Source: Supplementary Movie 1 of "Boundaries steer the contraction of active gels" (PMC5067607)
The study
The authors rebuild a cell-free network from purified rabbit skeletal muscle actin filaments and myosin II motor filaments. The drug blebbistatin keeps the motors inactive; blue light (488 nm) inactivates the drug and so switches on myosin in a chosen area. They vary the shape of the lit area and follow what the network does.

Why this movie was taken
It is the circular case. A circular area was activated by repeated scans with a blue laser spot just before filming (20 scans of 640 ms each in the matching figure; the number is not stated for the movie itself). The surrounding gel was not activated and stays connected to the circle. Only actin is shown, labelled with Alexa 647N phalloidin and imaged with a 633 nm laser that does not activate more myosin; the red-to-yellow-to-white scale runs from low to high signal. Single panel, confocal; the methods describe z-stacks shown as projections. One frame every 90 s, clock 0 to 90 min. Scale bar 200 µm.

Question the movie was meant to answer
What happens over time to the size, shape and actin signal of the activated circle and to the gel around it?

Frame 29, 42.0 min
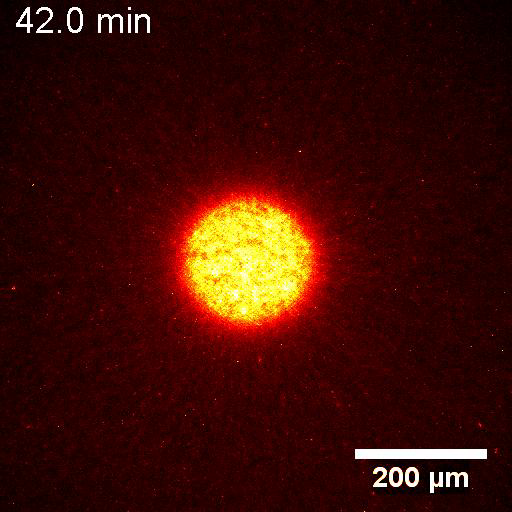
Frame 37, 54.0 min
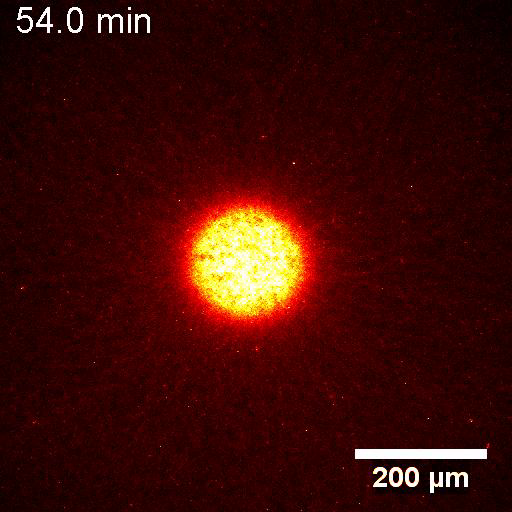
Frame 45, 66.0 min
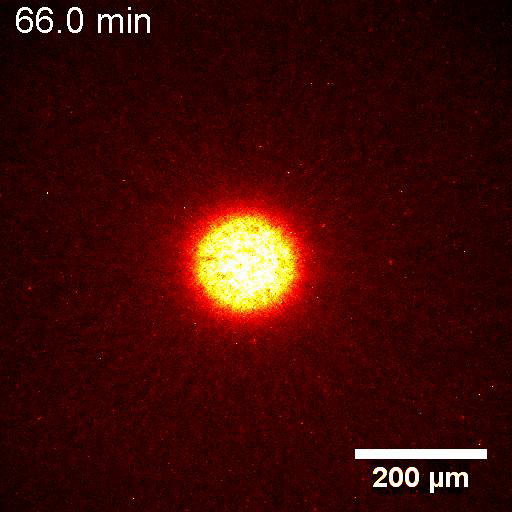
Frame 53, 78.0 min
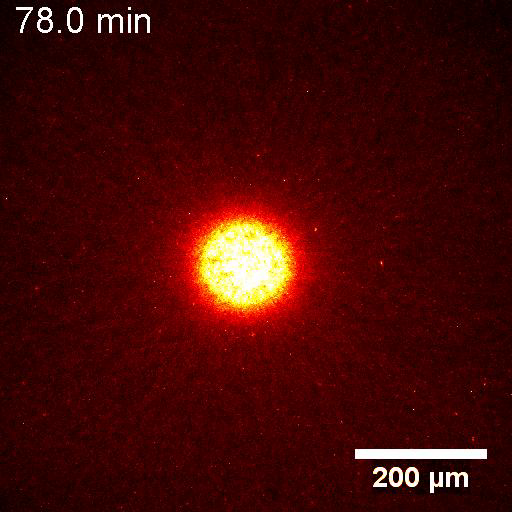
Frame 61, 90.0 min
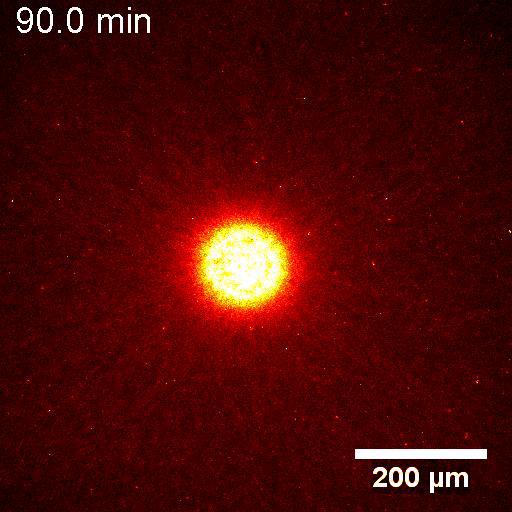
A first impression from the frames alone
The bright edge stops marking the lit gel: unlit gel accretes onto the disc. Seen: from about 30 min internal patches draw together faster than the bright edge narrows (78–90 min: about 15% against 6–7%). Patches once at the margin come to lie clearly inside it, and the collar thickens. Inference: unlit gel is compacted until it is optically part of the disc. A size curve taken from the bright outline would therefore show an apparent slowing or near-plateau that the active gel does not have. The accreted shell may also be a mechanical element, a compressed ring that redistributes load or traps fluid. A fixed brightness threshold on an increasingly blurred, bright object could produce part of the mismatch.

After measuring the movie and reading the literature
Glowing disc edge outgrows the gel beneath it
In this one movie the lit gel shrinks to about a fifth of its starting radius while its glowing outline stops at about 30%, largely because the picture is over-bright late on, with some dragged-in unlit gel adding to it.

The part that cannot be tested comes first: nothing in this movie labels the lit gel, and raw stacks are not available. Whether the collar is unlit gel, gel weakly activated by stray light, or glow is therefore not settled, and the evidence is one disc.

What is seen is clear. The speckle inside the disc works as a material label: it matches strongly between frames, recovers artificial shrinkage and vanishes in rotated controls. The original margin shrinks from 138 to about 27 px in 90 min, whereas the half-maximum outline stops at 43 px and the steepest gradient at 36 px. At the end the margin lies inside the outline in 8 of 8 sectors, and it shrinks faster than half-maximum in 15 of 15 intervals and than the steepest gradient in 14 of 15. Texture just outside the outline moves inward faster than the outline, so material passes through it; gel from 1.15 starting radii ends level with half-maximum. The reader's observation holds.

The cause is mostly less interesting. Taking frame 29, which has no clipped disc pixels, and simply amplifying and clipping it four- to fivefold raises the half-maximum/margin ratio from 1.12 to 1.43-1.51, and the steepest-gradient ratio from 1.05 to 1.30-1.39. The late movie shows 1.58 and 1.32. In the rectangle, where no sampled pixel clips, half-maximum lags the knots by about 10% and the steepest gradient not at all.

Evidence against a pure display effect: the 12% excess at 42 min precedes clipping; blur alone does not move the half-maximum outward; and simulated blurred, clipped discs stop at 30-38 px without the observed broad tail. Early on, gel beyond about 1.09 margin radii is stretched radially, as passive gel under pull should be, and later the nearest gel is compressed. A modest real compaction therefore remains likely, with an inner part up to 1.06 possibly activated by stray light.

The reader warned that a published size curve would show a false plateau. One published curve can be compared. The Figure 2b circle with the same 211 um start stays within about 3 um of the tracked margin at 49-90 min by our reading, 10-20 um below the movie's half-maximum; its last marker is partly hidden and could be up to 50 um. At 49 min the 10 um gap cannot be due to clipping, since few pixels are clipped then, and its cause is unknown. That this curve is this movie is inferred. A referee raised densification bias and the authors named oversaturation. A mechanical role for the shell is untested.

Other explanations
A. Accretion of unlit gel alone gives the lag. For: 8 of 8 sectors, flow across the outline, 12% excess before clipping, broad tail. Against: artificial clipping reproduces most of the late lag; the authors' curve stays near the margin; rectangle steepest gradient does not lag. About 0.15.
B. Display effect alone, no real collar. For: a check. Against: excess before clipping; linear blur does not move half-max outward (57.6 px disc gives 56.4-57.5 px); outside texture moves inward. About 0.1.
C. Collar partly activated by stray light, the laser cone or loosened inhibitor. For: the velocity kink is at 1.03-1.09 margin radii in frames 1-8 rather than at 1.0. Against: beyond that the gel is radially stretched (du/dr -2 to -5), as pulled gel should be. Could supply the part from 1.00 to 1.06 R0, which ends at 30.7 px. About 0.3 as a contributor; cannot be tested here.
D. Tracking bias or fixed pattern: not supported; synthetic recovery, nulls and 2-, 4-, 8-frame steps agree.
E. Shell as a load-bearing ring or fluid trap: untested, no force or flow data.

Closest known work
PMC5067607 (source; opened): nearest. Same experiment; its review file already raises densification and oversaturation as biases of the edge. What is left as new is only the size of the effect in this movie and the tracking of gel across the outline.
PMC5007339 (opened, passages): light-activated blebbistatin disc; inward speed comes to peak at the activation boundary, and stress propagates outside it in the model. Differs: thin 2D network, smaller areas; no outline bias or accretion in the passages read.
PMC6018151 (opened, passages): free actomyosin sheet densifying first at its periphery; no unlit surround.
PMC11244807 (not opened, abstract only): collagen densified by contracting cells; a lead on the same general kind of process.

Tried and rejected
Collar mass from integrated intensity: rejected because of late clipping and an apparent gain step near 10.5 min. Log-profile steepest edge: unstable (41-45 px, frames 45-61). Damped-spring fits give plateau K 0.22 for the margin and 0.32 for half-max, but a single exponential fits the margin much better (rms 0.83 vs 2.91 px, K 0.10), so no plateau is claimed. Fine velocity gradients in frames 47-56 were too noisy. The first version's statement that clipping explains the gap from the authors' curve throughout was dropped: at 49 min there is a 10 um gap with almost no clipping. Literature: seven open-PMC searches.

